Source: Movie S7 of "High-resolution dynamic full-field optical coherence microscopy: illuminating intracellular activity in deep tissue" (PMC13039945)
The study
The authors build a label-free microscope with 100× oil objectives (NA 1.25) and a bright incoherent white light source, and image fresh ex vivo mouse (C57BL/6) liver and small intestine. Contrast comes from intensity fluctuations caused by motion inside the tissue.

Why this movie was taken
It tests how image processing affects the picture. It is not a time-lapse: one en face field of liver is shown as RGB images made with different cut-off frequencies, printed top left (2 to 250 Hz; the supplied first frame reads 250 Hz and the last 2.0 Hz). Normally 512 raw images are taken at 500 per second (about 1 s), each pixel's fluctuations are Fourier transformed, and low, middle and high frequencies are shown as blue, green and red. How the bands are set at each cut-off is not stated. No dyes or labels are used. Liver contains hepatocytes and sinusoids (capillary-like vessels), but none are marked here. The system's field of view is about 173 µm; there is no scale bar, and the depth is not given.

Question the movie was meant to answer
Does the cut-off frequency used in the analysis change what can be seen in the tissue, and how?

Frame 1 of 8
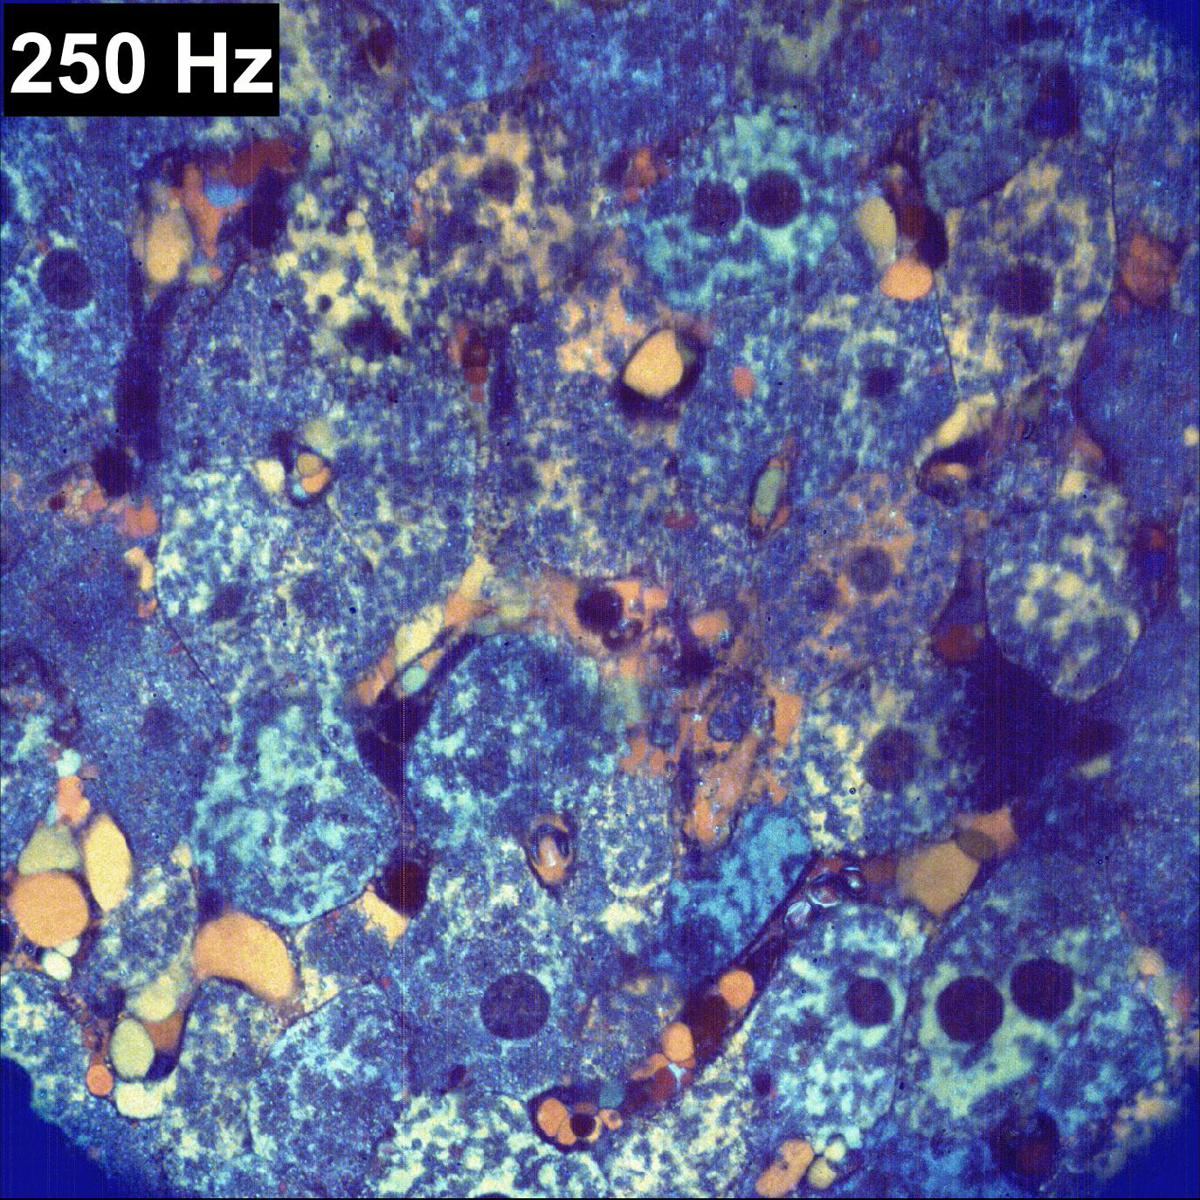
This is freshly excised mouse liver, where hepatocytes sit in plates beside sinusoids, the narrow vessels that normally let blood plasma reach them. Inside hepatocytes, mitochondria, vesicles and other organelles are moved by ATP-dependent transport and thermal jostling, and that motion makes scattered light fluctuate. The movie reprocesses one field with different frequency cut-offs, so later differences will come from which motions are counted, not from the cells changing. At 500 images per second, 250 Hz is the highest measurable frequency, so this is the full-band view.

Here hepatocytes fit together as large polygonal cells with thin, dark borders. Their mottled cytoplasm fluctuates strongly around round, quieter nuclei, probably because organelles scatter and move more than chromatin does; at least two cells are binucleate, as is common in liver. Neighbouring hepatocytes differ in frequency balance, some weighted toward slower motion and others toward faster, which may reflect organelle content or metabolic state. The largest dark patch is probably part of a nearly motionless hepatocyte, because the paper's depth series of this field (Movie S2) shows two nuclei inside it at neighbouring depths; it may be dying or short of ATP. The narrower dark clefts are probably sinusoids. Many hold smooth, rounded bodies weighted to middle and high frequencies, about 5 to 12 µm across if the frame spans 173 µm. The larger ones exceed a mouse red cell, about 5.5 µm wide (PMC10891711), so hepatocyte blebs are a candidate. The cytoplasm is still in motion, but that alone does not prove active metabolism.

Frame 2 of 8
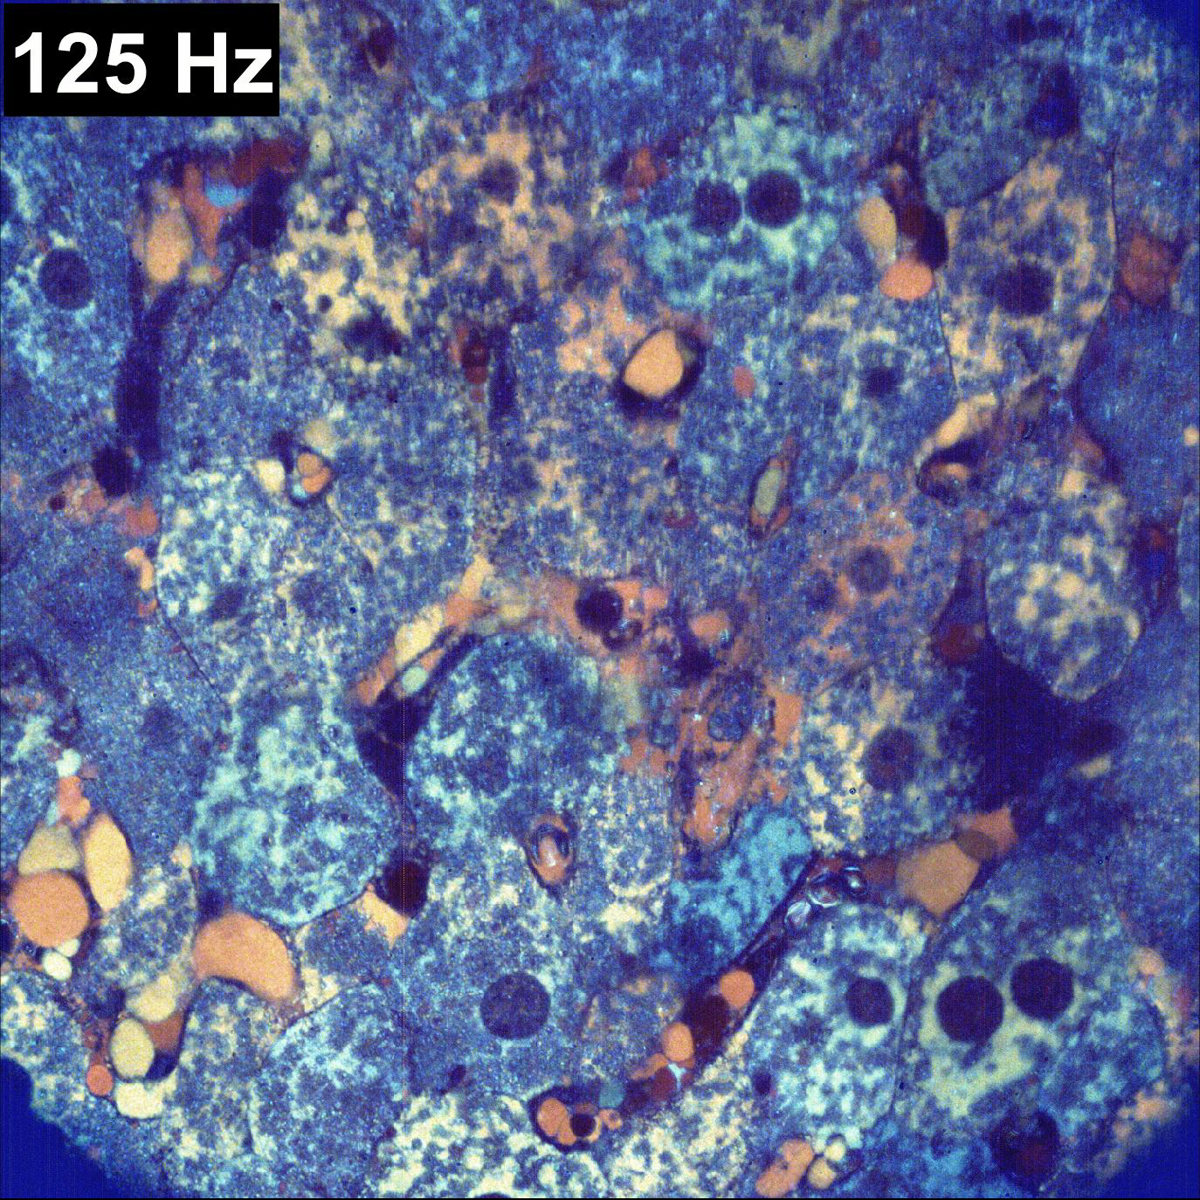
The hepatocytes themselves did not change. Discarding fluctuations between 125 and 250 Hz leaves nearly every structure intact, so none of them needs that fastest motion to be seen. That fits organelle physics: in this kind of interference imaging, a vesicle carried along the optical axis at about 1 µm/s, a typical motor speed, should flicker at only about 5 Hz, and thermal jostling in crowded cytoplasm also usually loses power toward high frequencies.

Hepatocyte cytoplasm keeps its mottling, nuclei stay quiet, and the differences between neighbouring cells persist, so those differences do not depend on the fastest motions. The slow channel is unchanged. Nuclei and dark clefts lose a little high-frequency signal, as expected if part of the discarded band was camera and photon noise. It was not only noise, though: in Movie S8, which shows the same field with other band limits, even a 240 to 250 Hz channel still picks out the rounded bodies. Here the larger bodies keep their weighting to middle and high frequencies, but their lead over cytoplasm shrinks, from about 3.5 to 2.8 times cytoplasm's height above nuclei in the high-frequency channel. Very fast motion, perhaps with some aliasing, is therefore concentrated in these bodies; their identity stays open.

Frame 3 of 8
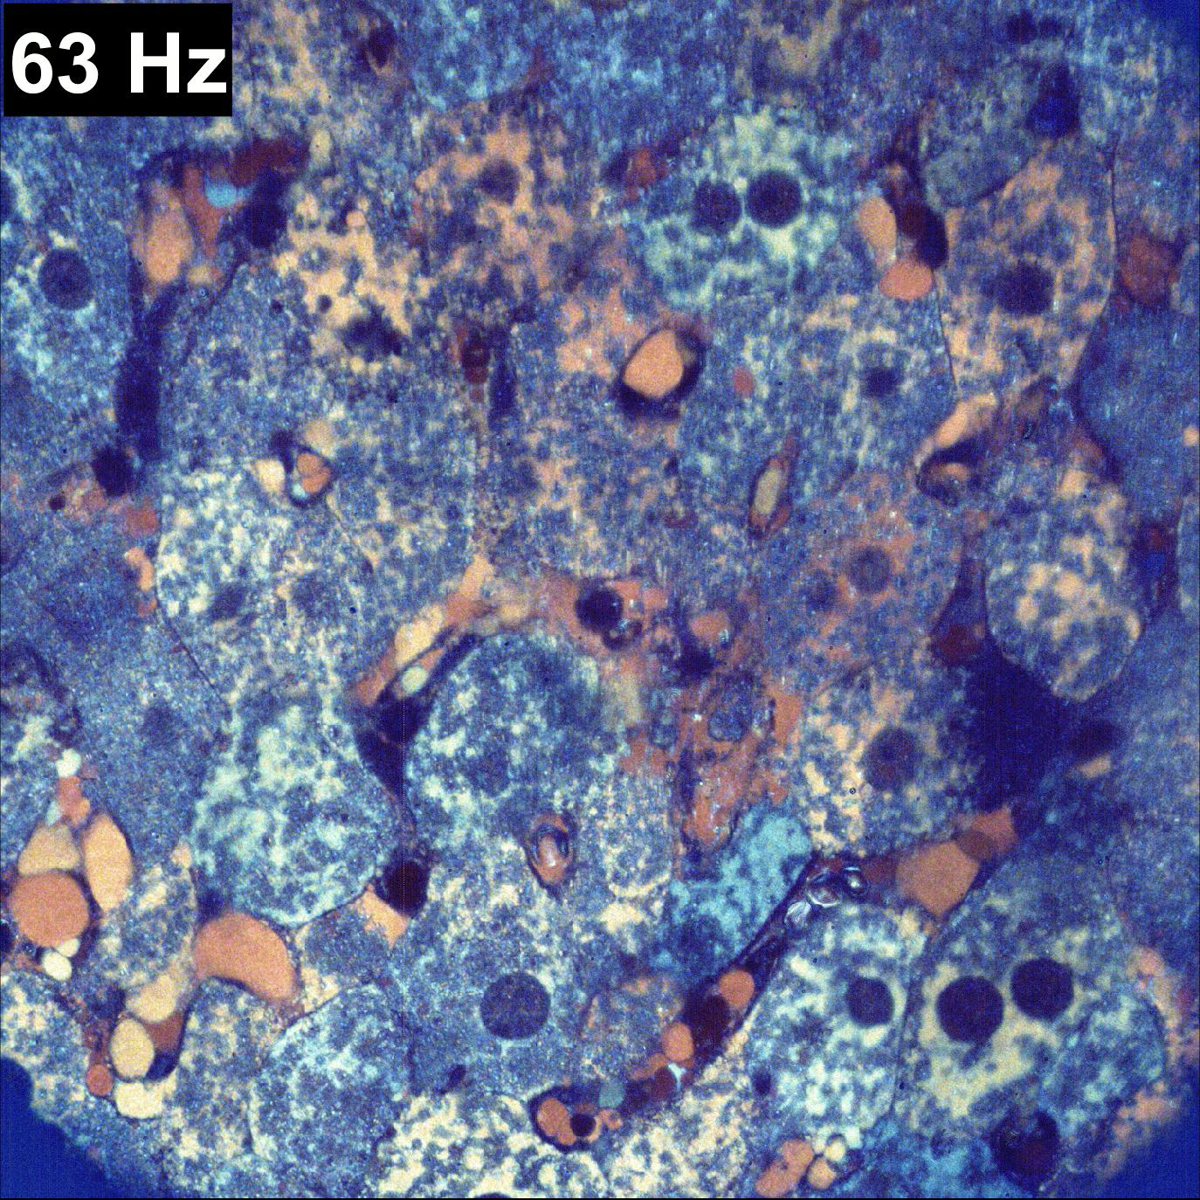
The hepatocytes are again unchanged, and motion below 63 Hz, a quarter of the original band, is enough to show their mottled cytoplasm, quiet nuclei and cell-to-cell differences. Organelle motion in these cells therefore leaves a clear signature at slower rates. Cytoplasm even stands out more strongly from nuclei in the high-frequency channel than in the full band, probably because that channel now counts slower, stronger organelle motion and less noise.

The larger rounded bodies lose much of their lead: in the high-frequency channel they now rise about twice as far above nuclei as cytoplasm does, and in the middle channel they only match it. Their interiors also look grainier; with fewer frequencies to average, that grain is probably statistical rather than granules inside them. Their lack of cytoplasmic mottling fits organelle-poor blebs, which hepatocytes are known to push into sinusoids when oxygen runs out. Fast-diffusing proteins inside could explain their weighting to higher frequencies. Elongated examples reach about 13 to 17 µm in length, and the smaller bodies may still be red cells.

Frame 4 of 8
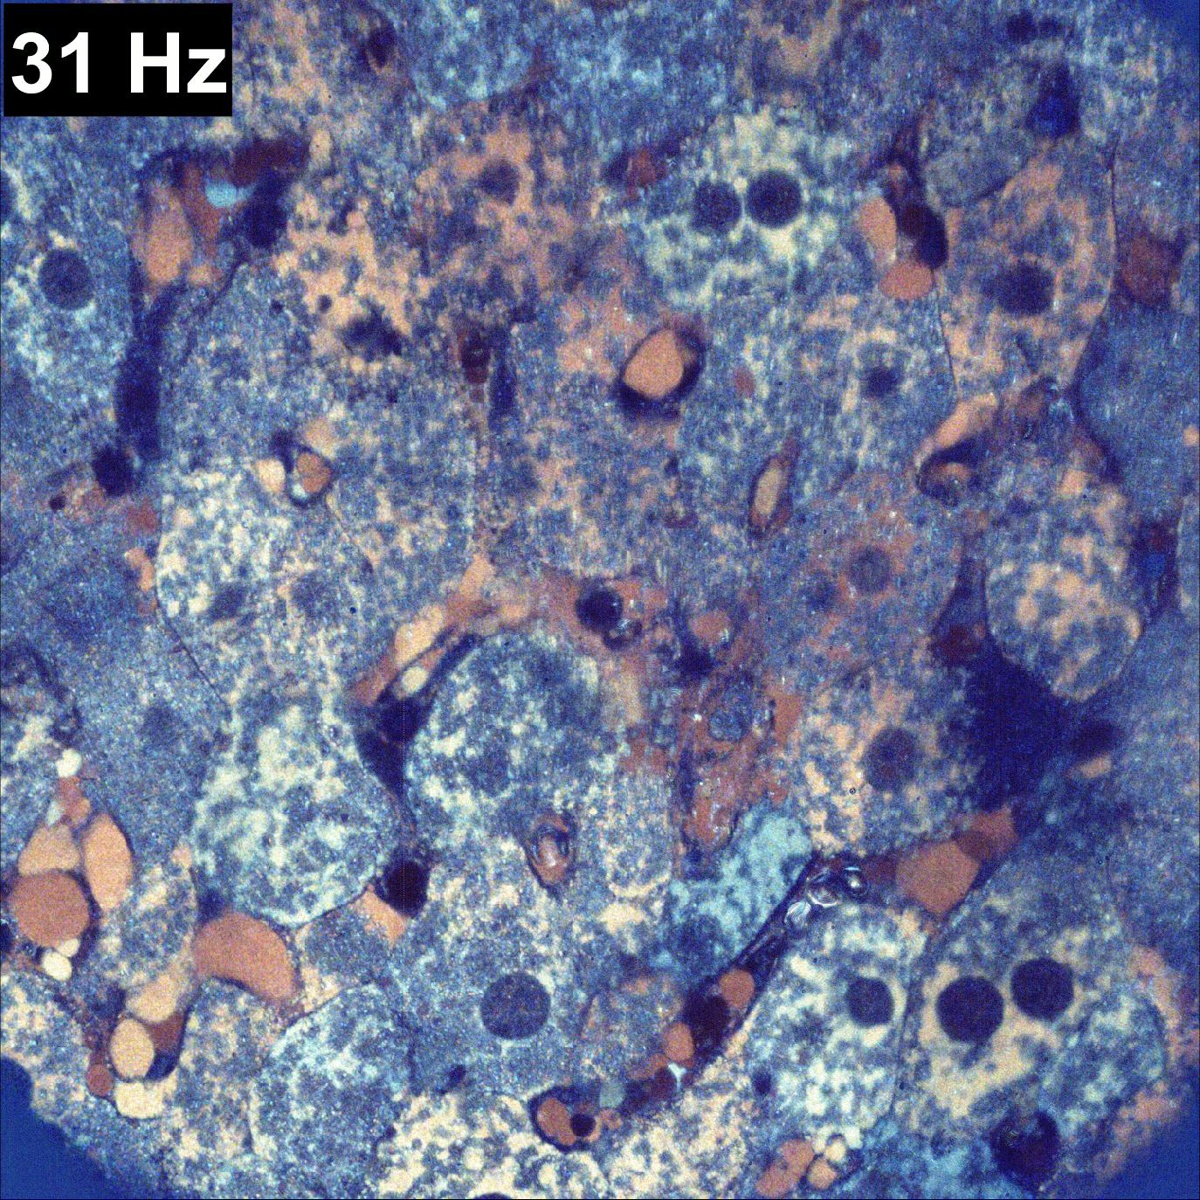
The hepatocytes are unchanged, and motions below 31 Hz, taking roughly 30 ms or longer per cycle, still separate mottled cytoplasm from quieter nuclei and cells from each other. In the high-frequency channel cytoplasm now stands about twice as far above nuclei as it did at 250 Hz. Organelle jostling and transport in crowded cytoplasm would be expected to fall largely in this range. The most slow-weighted hepatocytes become paler and more neutral because their middle- and high-frequency channels now also catch organelle motion. Their slow channel has not changed since 250 Hz, so the upper bands move down with the cut-off while the slow band stays fixed; comparison with Movie S8 puts the middle-to-high boundary near 10 Hz here. Frequency balance is therefore relative and not a fixed speed for each cell.

The probable blebs in the sinusoids keep their weighting to higher frequencies, so their fluctuations seem spread more evenly across the remaining range than those of cytoplasm. They stay well above the dark clefts beside them, which argues against camera noise alone and fits small scatterers diffusing in dilute, organelle-poor contents. Grain increases further across cytoplasm and blebs, probably from having fewer frequencies to average.

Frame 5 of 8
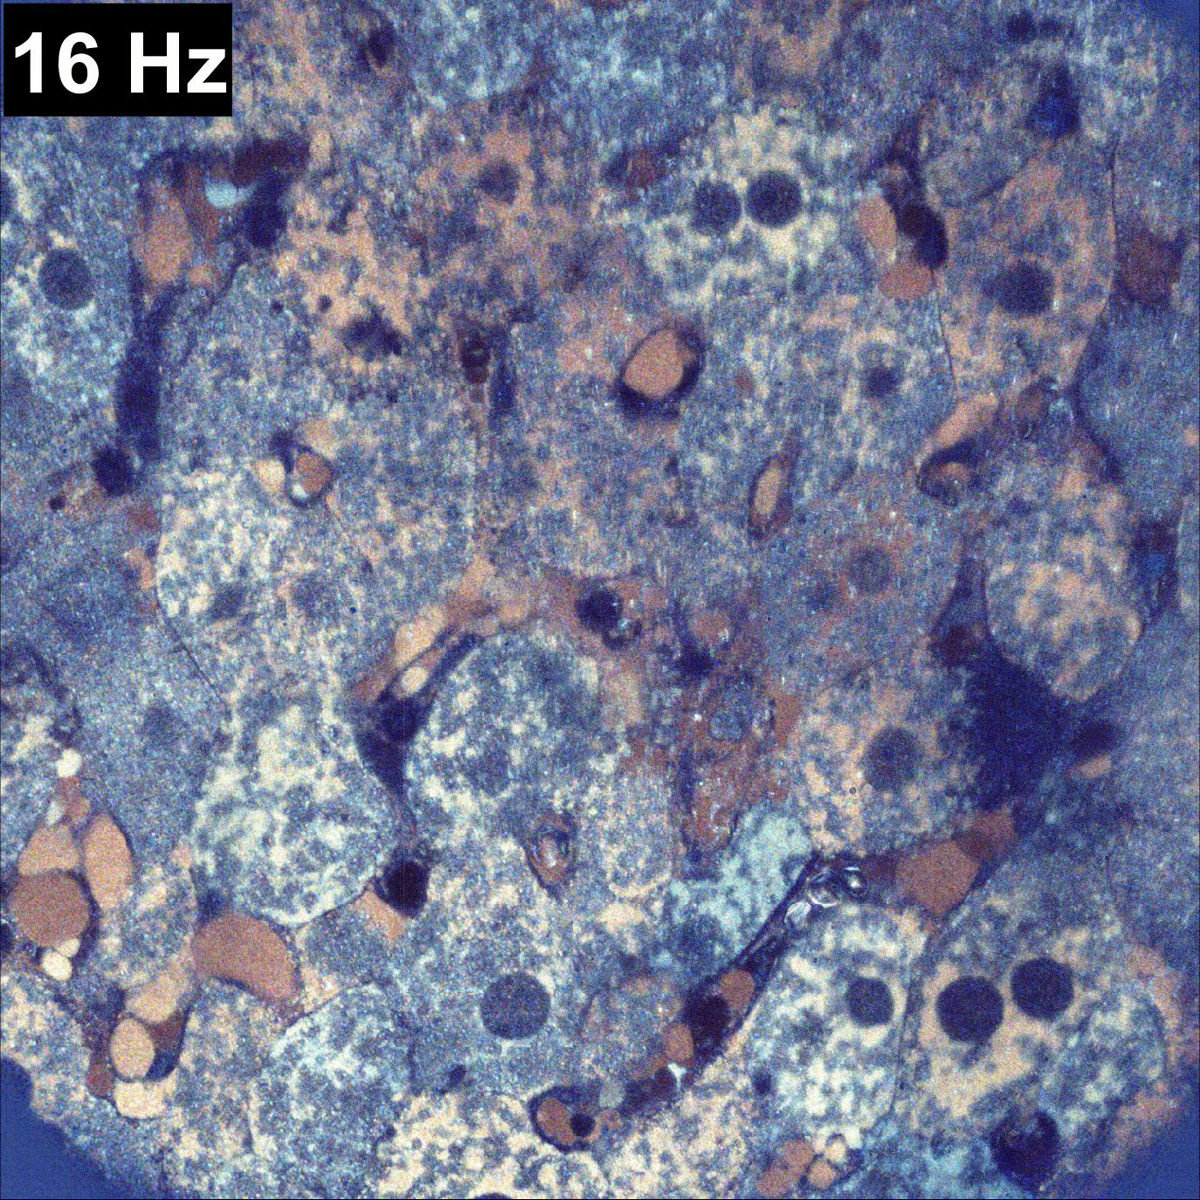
The hepatocytes are unchanged, and motions below about 16 Hz, each cycle lasting 60 ms or more, still reveal mottled cytoplasm, quiet nuclei and thin cell borders. Motor-driven vesicles at about 1 µm/s would fall inside this range, but so would thermal wandering of mitochondria, so the image cannot separate the two.

The slow-weighted hepatocytes become greyer and the probable blebs more muted, so their frequency balances move closer together. In the high-frequency channel the larger blebs now rise only slightly above cytoplasm. Because the slow band stays fixed while the upper bands sink toward it, cells should converge for almost any smooth spectrum. Scatterers diffusing freely, which fluctuate almost equally below a characteristic rate, would do this; so would the scale-free inverse power law reported for intracellular motion, which has no such rate (PMC12642996). The convergence therefore does not reveal the organelles' own speed.

Fine speckle now breaks up cytoplasm, nuclei and blebs alike. A roughly 1 s recording resolves steps of about 1 Hz, leaving only some 16 frequencies to share, so these specks should not be read as individual organelles.

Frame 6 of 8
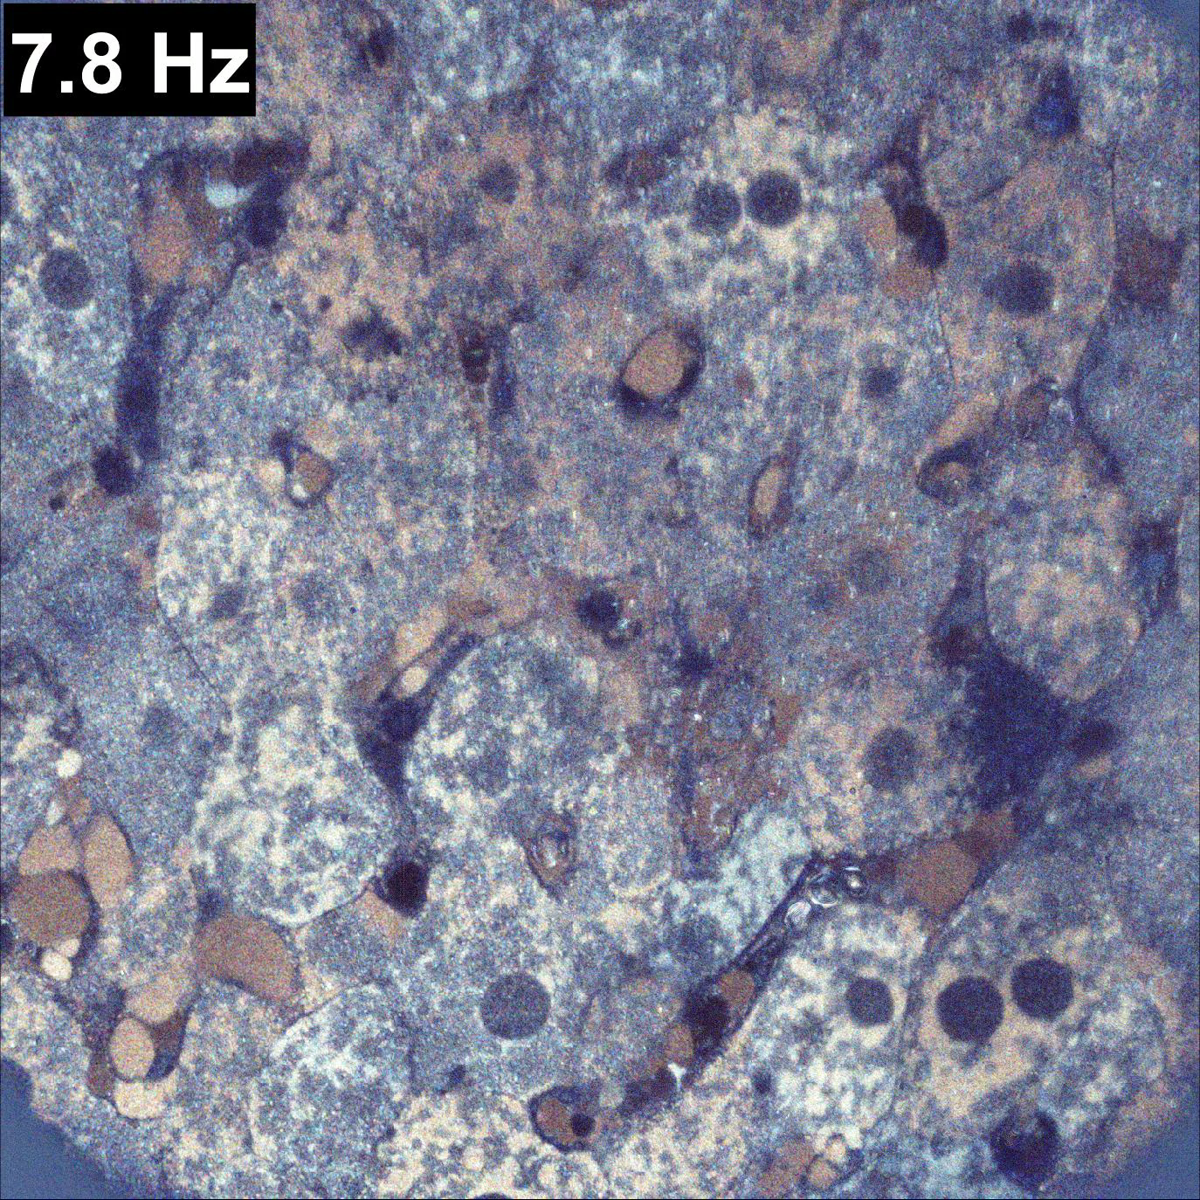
The hepatocytes are unchanged, but motions below 7.8 Hz, each cycle lasting about 130 ms or more, no longer separate neighbouring cells well by frequency balance. The slow-weighted hepatocytes move most, drifting toward neutral grey as their upper channels come to resemble the unchanged slow one. The probable blebs lose more of their high-frequency cast, and in the high-frequency channel most of the larger ones now sit slightly below cytoplasm instead of far above it. Because the upper bands now lie close to the slow band, the convergence alone cannot show which kind of motion is responsible. Much of what distinguished these cells by speed probably lies above 8 Hz.

What survives is fluctuation strength: mottled, organelle-rich cytoplasm still stands out from quiet nuclei, and blebs remain smooth and well above the dark sinusoidal clefts. Strength depends on how much material scatters as well as how much it moves, so a brighter hepatocyte is not necessarily a more active one. Vesicles moving axially much faster than about 1.5 µm/s would now be largely excluded. Only about eight frequencies remain, and coarse grain increasingly blurs cytoplasmic detail.

